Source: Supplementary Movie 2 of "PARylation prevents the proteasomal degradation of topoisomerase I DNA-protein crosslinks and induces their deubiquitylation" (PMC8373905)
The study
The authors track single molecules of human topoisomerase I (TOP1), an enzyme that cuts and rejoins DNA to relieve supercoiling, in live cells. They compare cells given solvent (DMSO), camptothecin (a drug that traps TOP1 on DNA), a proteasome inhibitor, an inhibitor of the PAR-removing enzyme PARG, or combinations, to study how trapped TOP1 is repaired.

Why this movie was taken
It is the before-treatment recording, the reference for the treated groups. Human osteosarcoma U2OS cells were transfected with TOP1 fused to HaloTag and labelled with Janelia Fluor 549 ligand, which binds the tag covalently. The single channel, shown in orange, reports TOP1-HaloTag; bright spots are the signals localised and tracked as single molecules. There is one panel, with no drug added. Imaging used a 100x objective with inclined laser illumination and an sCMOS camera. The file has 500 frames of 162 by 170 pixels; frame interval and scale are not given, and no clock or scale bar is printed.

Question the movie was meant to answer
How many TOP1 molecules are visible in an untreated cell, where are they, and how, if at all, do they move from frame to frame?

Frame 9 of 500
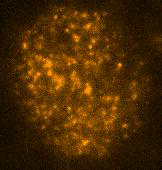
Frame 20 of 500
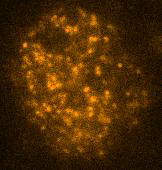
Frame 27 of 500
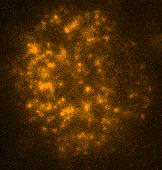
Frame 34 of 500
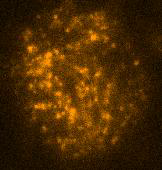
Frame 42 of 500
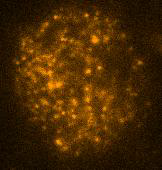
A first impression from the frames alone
The longest TOP1 stays lie mostly at or near the nuclear rim and follow one another through the recording. Seen: the positions held longest are mostly peripheral. They are the upper-edge spot (about 5-107), an upper-nuclear spot (about 115-229), the dense-side edge spot (about 205-406), a lower sparse-side edge spot (about 343-457) and the lower-tip spot (about 400-500). Central clusters at the same times are redrawn between samples. Established: peripheral chromatin is often heterochromatic, lamina-tethered and less mobile than interior chromatin. Inference: TOP1 retention, or the mobility of the chromatin carrying it, may depend on radial position even without drug. The notes list these stays singly and draw no radial pattern. The main alternative is detection bias, because rim spots are less crowded and easier to follow.

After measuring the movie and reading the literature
Long TOP1 stays are not a rim feature
The five long-lasting TOP1 spots the first reader saw are real, but of all 42 long-lasting spots in this cell only 12 lie in the outer 40% of the nucleus and many last at the same time, so they neither favour the nuclear edge nor take turns.

TOP1 in this untreated nucleus is largely mobile, but some molecules or small groups hold position for seconds. The first reader noted five such stays, placed them near the rim and saw them follow one another. I asked whether they represent all long stays.

First, what cannot be tested: there is no lamin marker, no H2B control, and one cell per condition. One result also leans against me. Of 16 stays lasting 100 frames, 14 lie in the outer 60% of the nucleus and 2 in the core (p 0.004 per detected stay; matched p 0.01). I chose that cut after seeing the counts. It does not clearly repeat in the other movies and reverses in Movie 4. It describes a sparse core, not a favoured rim.

All five spots exist, though the lower sparse-side one may be two successive spots. At about 20 ms per frame (10 s films) most last about 2-4 s. Only one is clearly at the border; three lie about 1-1.5 µm in.

The rim pattern fails a full count. Of 42 stays lasting 60 frames, 12 lie in the outer 40% of the area; of the 16 lasting 100, 7 do, close to their share. Matched for local brightness and time, stays in the outer 20% or 40% are no longer than others (p 0.73, 0.53). One interior stay, 52 px deep, lasts over 100 frames. Nor do the stays take turns: at least three coexist in every frame, and end-to-start coincidences match random timing (10 of 21, p 0.16).

Crowding does push observers towards the rim. Injected stays were fully recovered at the rim but in 74-84% of cases inside, and a simple tracker placed 15 of 15 of its longest tracks within 25 px of the border. Bleaching is nearly uniform. Planted rim stays visibly raised the rim share, although the KS test missed them, so a weak excess stays possible.

In 0 of 4 other non-CPT movies do long stays significantly exceed the rim's area share; Movie 5 leans that way. Spots in the outermost fifth jitter less here (p 0.016), as reported for nucleosomes (PMC5072619), but this is not significant in three movies and reversed in a fourth.

The source paper's text passages, Fig. 1 and Supplementary Fig. 1 give jumps and counts, without radial analysis.

Seen: real individual stays, spread over the nucleus. Inferred: the rim pattern and sequence come from choosing isolated spots. Unsupported: TOP1 retention that depends on the rim. The cause of any single stay is untested.

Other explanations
1. Rim-dependent TOP1 retention (about 7%). For: 4 of 16 stays >=100 in the outermost fifth; Movie 5 leans that way. Against: 12 of 42; matched p 0.73 and 0.53; 0 of 4 other movies significant. An adjusted regression lengthens stays towards the CENTRE (log effect 0.63, CI 0.09-1.21, stays >=30; 0.30, CI -0.10 to 0.70, stays >=15). That regression and the outer-60% result disagree; the regression averages crowding over the stay, which late, long stays lower, so I trust matching more.
2. Too few very long stays in the core (about 15% as biology). For: 14 v 2, matched p 0.01. Against: cut chosen afterwards, no clear repeat, opposite in Movie 4.
3. Less mobile rim chromatin, seen as jitter (about 25%, weak). For: 0.21 px² in the outermost fifth v 0.75-1.08, p 0.016, 115 tracks. Against: not significant in Movies 1, 4, 5 and reversed in Movie 3, p 0.056.
4. Crowding bias: shown, modest.
5. Uneven bleaching (about 3%): tau differs by 6%.
6. Repeated or saturated frames: no identical adjacent frames, 0.007% saturated.

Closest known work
PMC5072619 (opened, passages), nearest: HeLa nucleosomes move less at the nuclear periphery than inside (MSD 0.013 t^0.39 v 0.018 t^0.44 µm²). Same: radial position against motion of chromatin-bound single molecules. Differs: H2B not TOP1, separate focal planes, mobility not stay length. Left as new: nothing firm, since neither the rim stays nor the jitter effect repeats.
PMC8373905 (source, opened): no radial analysis found.
PMC8661406 (opened by keyword only, no match): abstract reports nucleolar Top1 enrichment in Drosophila.
PMC12464825 (abstract only): TOP2B and lamina contacts; no TOP1 dwell times.
PMC7168861 (abstract only): DNA dynamics form a mosaic of domains, uncoupled from compaction.

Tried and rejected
Nearest-neighbour tracking alone breaks interior stays and gave an outer bias; replaced by a temporal-median detector tested with injected spots. KS tests were underpowered in the planted control, so I used area shares with intervals, log-rank and matched pairs. The CPT mask follows background and was dropped. The jitter effect and the core deficit did not hold across movies. The dim stay at (8,61), frames 77-413, 2 px from the mask edge, was kept in the counts. Cannot be run here: lamin marker, Halo-H2B control, more untreated cells.

